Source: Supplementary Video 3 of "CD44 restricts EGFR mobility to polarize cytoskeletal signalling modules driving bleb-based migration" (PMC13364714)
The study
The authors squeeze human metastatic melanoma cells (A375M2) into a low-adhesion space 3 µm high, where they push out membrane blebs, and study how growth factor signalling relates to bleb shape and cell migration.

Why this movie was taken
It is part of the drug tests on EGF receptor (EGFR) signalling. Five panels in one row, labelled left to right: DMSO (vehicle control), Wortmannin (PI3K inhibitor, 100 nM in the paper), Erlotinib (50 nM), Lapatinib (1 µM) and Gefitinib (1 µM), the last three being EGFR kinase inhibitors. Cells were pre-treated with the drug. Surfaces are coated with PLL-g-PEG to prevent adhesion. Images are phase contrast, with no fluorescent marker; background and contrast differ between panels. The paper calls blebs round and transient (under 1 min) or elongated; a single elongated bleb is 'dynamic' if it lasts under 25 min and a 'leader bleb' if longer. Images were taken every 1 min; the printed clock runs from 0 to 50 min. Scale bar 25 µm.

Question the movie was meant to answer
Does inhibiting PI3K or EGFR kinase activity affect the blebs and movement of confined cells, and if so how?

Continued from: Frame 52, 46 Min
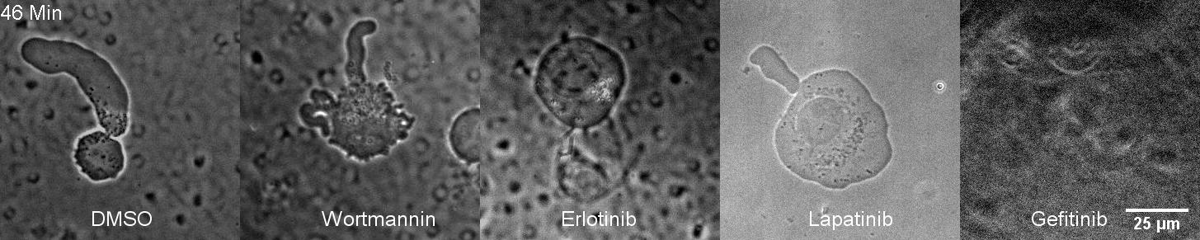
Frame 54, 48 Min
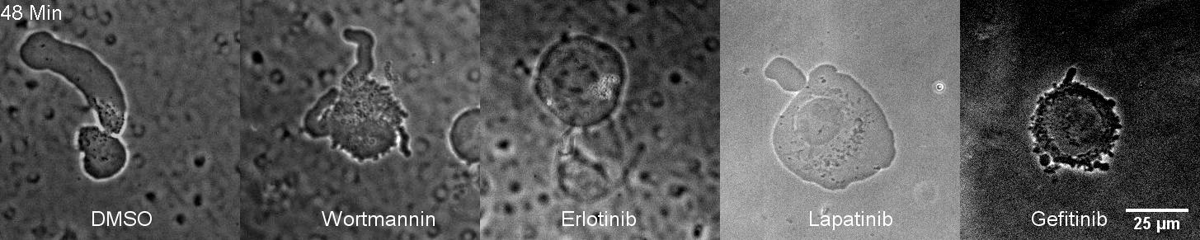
The control cell now raises a broad bulge on its body while its leader bleb stays inflated. In DMSO, small rim blebs give way by 47 min to a smooth edge on the side away from the neck, which rounds into a lobe by 48 min. This resembles the 24-minute bulge, so cortex there has probably detached or weakened. The narrow neck may limit fluid exchange with the bleb, whose tip swells slightly without advancing; in other confined A375 cells the leader-bleb neck slows diffusion of soluble protein (PMC4522647).

The lapatinib cell now begins to withdraw its bleb, which shortens from about 25 to 20 µm and loses about a quarter of its area, as one rim lobe flattens and another rises beside the bleb's base. Returning cytosol probably shifts pressure around the rim.

The wortmannin cell's longest bleb leans over, then hooks the opposite way; a flank bleb unfurls and refolds, and a thin one emerges opposite. Back in focus, the gefitinib cell has not moved away and carries only short blebs, the longest about 7 µm; when its arched bleb retracted is unknown. Erlotinib is unchanged.

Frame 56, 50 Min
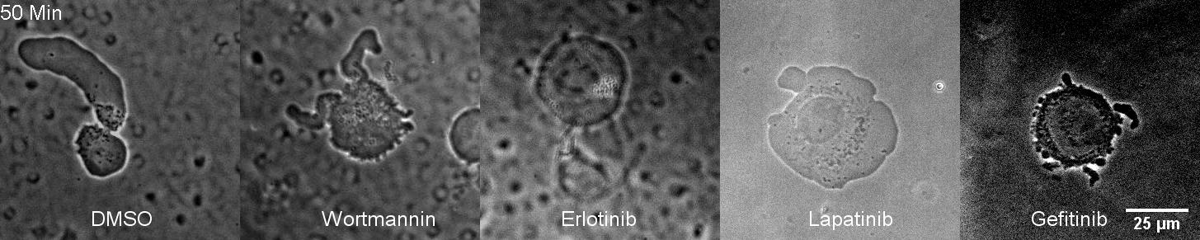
The cells end the movie with the contrast mostly intact: the control holds one leader bleb, while the treated cells retract theirs or share pressure among several. In DMSO, the tip slims, then evens out, as granules stay packed at the neck and the body's bulge rounds off. This bleb has lasted nearly 50 minutes.

The gefitinib cell pushes out two blebs of about 10 µm by 49 min, which bend within a minute as its older one shortens; it is pressurised, but at several weak sites. The lapatinib bleb shrinks to about 13 µm as the neighbouring rim lobe broadens, consistent with cytosol returning. The wortmannin cell's long bleb straightens and hooks again, still on the base it has kept since 31 min, while its flank bleb balls up, then unfurls; persistence is therefore not lost here, but exclusivity is. Erlotinib is unchanged.

EGFR and PI3K signalling therefore probably support sustained elongation into one outlet more than bleb initiation, although gefitinib's early small bleb also lasted about 30 minutes. With one cell per condition, a control body that crept only about 14 µm after 12 min, and a bleb-free erlotinib cell that moved as far, this movie cannot settle the effect on migration.

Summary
Confined melanoma cells turn cortical contraction into cytoplasmic pressure, and membrane bulges wherever cortex is weak or detached. In DMSO, the first large bleb empties by 4 min as one elongated bleb takes over. It stays near 50 µm from about 16 min, passes the leader-bleb threshold by 28 min and survives to 50 min. It steers repeatedly, most clearly at 29–31 min, while granules collect at its neck. The wortmannin cell keeps several thin outlets at once; most hook, fold or collapse within minutes, but its longest, about 20–25 µm, keeps one base from 31 to 50 min while bending. The erlotinib cell elongates a bleb to nearly 40 µm by 8 min, loses it by 16 min and then stays rounded with shallow bulges. The lapatinib cell loses its early blebs by 34 min and spreads its rim, then sends out a bleb of about 30 µm at 43 min that first thickens and then empties to 13 µm. The gefitinib cell keeps a small bleb until about 32 min, then swaps short ones. My inference is that the control feeds one outlet alone, while the treated cells share pressure among outlets or retract them.

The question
The movie answers the bleb part only partly. Only the DMSO cell builds an elongated leader bleb (20, 30, 40 and 50 min). Treated cells still start and even elongate blebs, so pressure and initiation survive; what looks weak is exclusive commitment to one outlet. Persistence is not lost everywhere: lapatinib's early bleb, gefitinib's squat bleb and wortmannin's longest bleb all lasted. The paper's Supplementary Video 4 points the same way for EGFR: one EGFR-depleted cell loses its bleb by about 16 min, and the other keeps a squat bleb and then forms several outlets. Migration is not answered. The DMSO body creeps about 14 µm toward its bleb between 12 and 50 min, whereas control bodies in Supplementary Videos 2 and 4 travel roughly 15 to 65 µm in 50 min. The bleb-free erlotinib body moves about 12 µm between 20 and 30 min and a further 12 µm by 50 min, mostly before 40 min. The gefitinib body hardly moves after 12 min. One cell per condition, with no pre-drug baseline, cannot separate drug effects from cell-to-cell variation.

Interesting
First, the DMSO leader bleb turns by an elbow passing rearward (29–31 min), suggesting tip growth with retrograde cortex flow; such flow, with myosin II at the neck, is known in confined A375-M2 cells (PMC8253594). I am moderately sure, since some other bends look like shaft contraction. Imaging F-actin and myosin II, with bleached marks on the cortex, would separate these.

Second, the erlotinib body widens from about 22 to 34 µm and the lapatinib body gains a broad clear rim. The added area seems larger than the early blebs could return, so cells may swell, flatten or unfold membrane. Confidence is low to moderate; volume measurements and untreated bleb-free cells would test it. Erlotinib's drift lengthens a strand to its paler neighbour, perhaps a tether or division bridge, which membrane and midbody markers could identify. What drives a round cell along without a bleb is unclear.

Third, wortmannin blebs are beaded and hooked (20, 30, 50 min), possibly from stop-start growth and uneven cortex assembly. The shape is clear, but its link to PI3K is weakly supported, because the "multiple" bleb cell in Supplementary Video 1, for which no drug is named, also makes several thin, hooked blebs. Faster cortex imaging with a selective PI3K inhibitor and washout would test it.

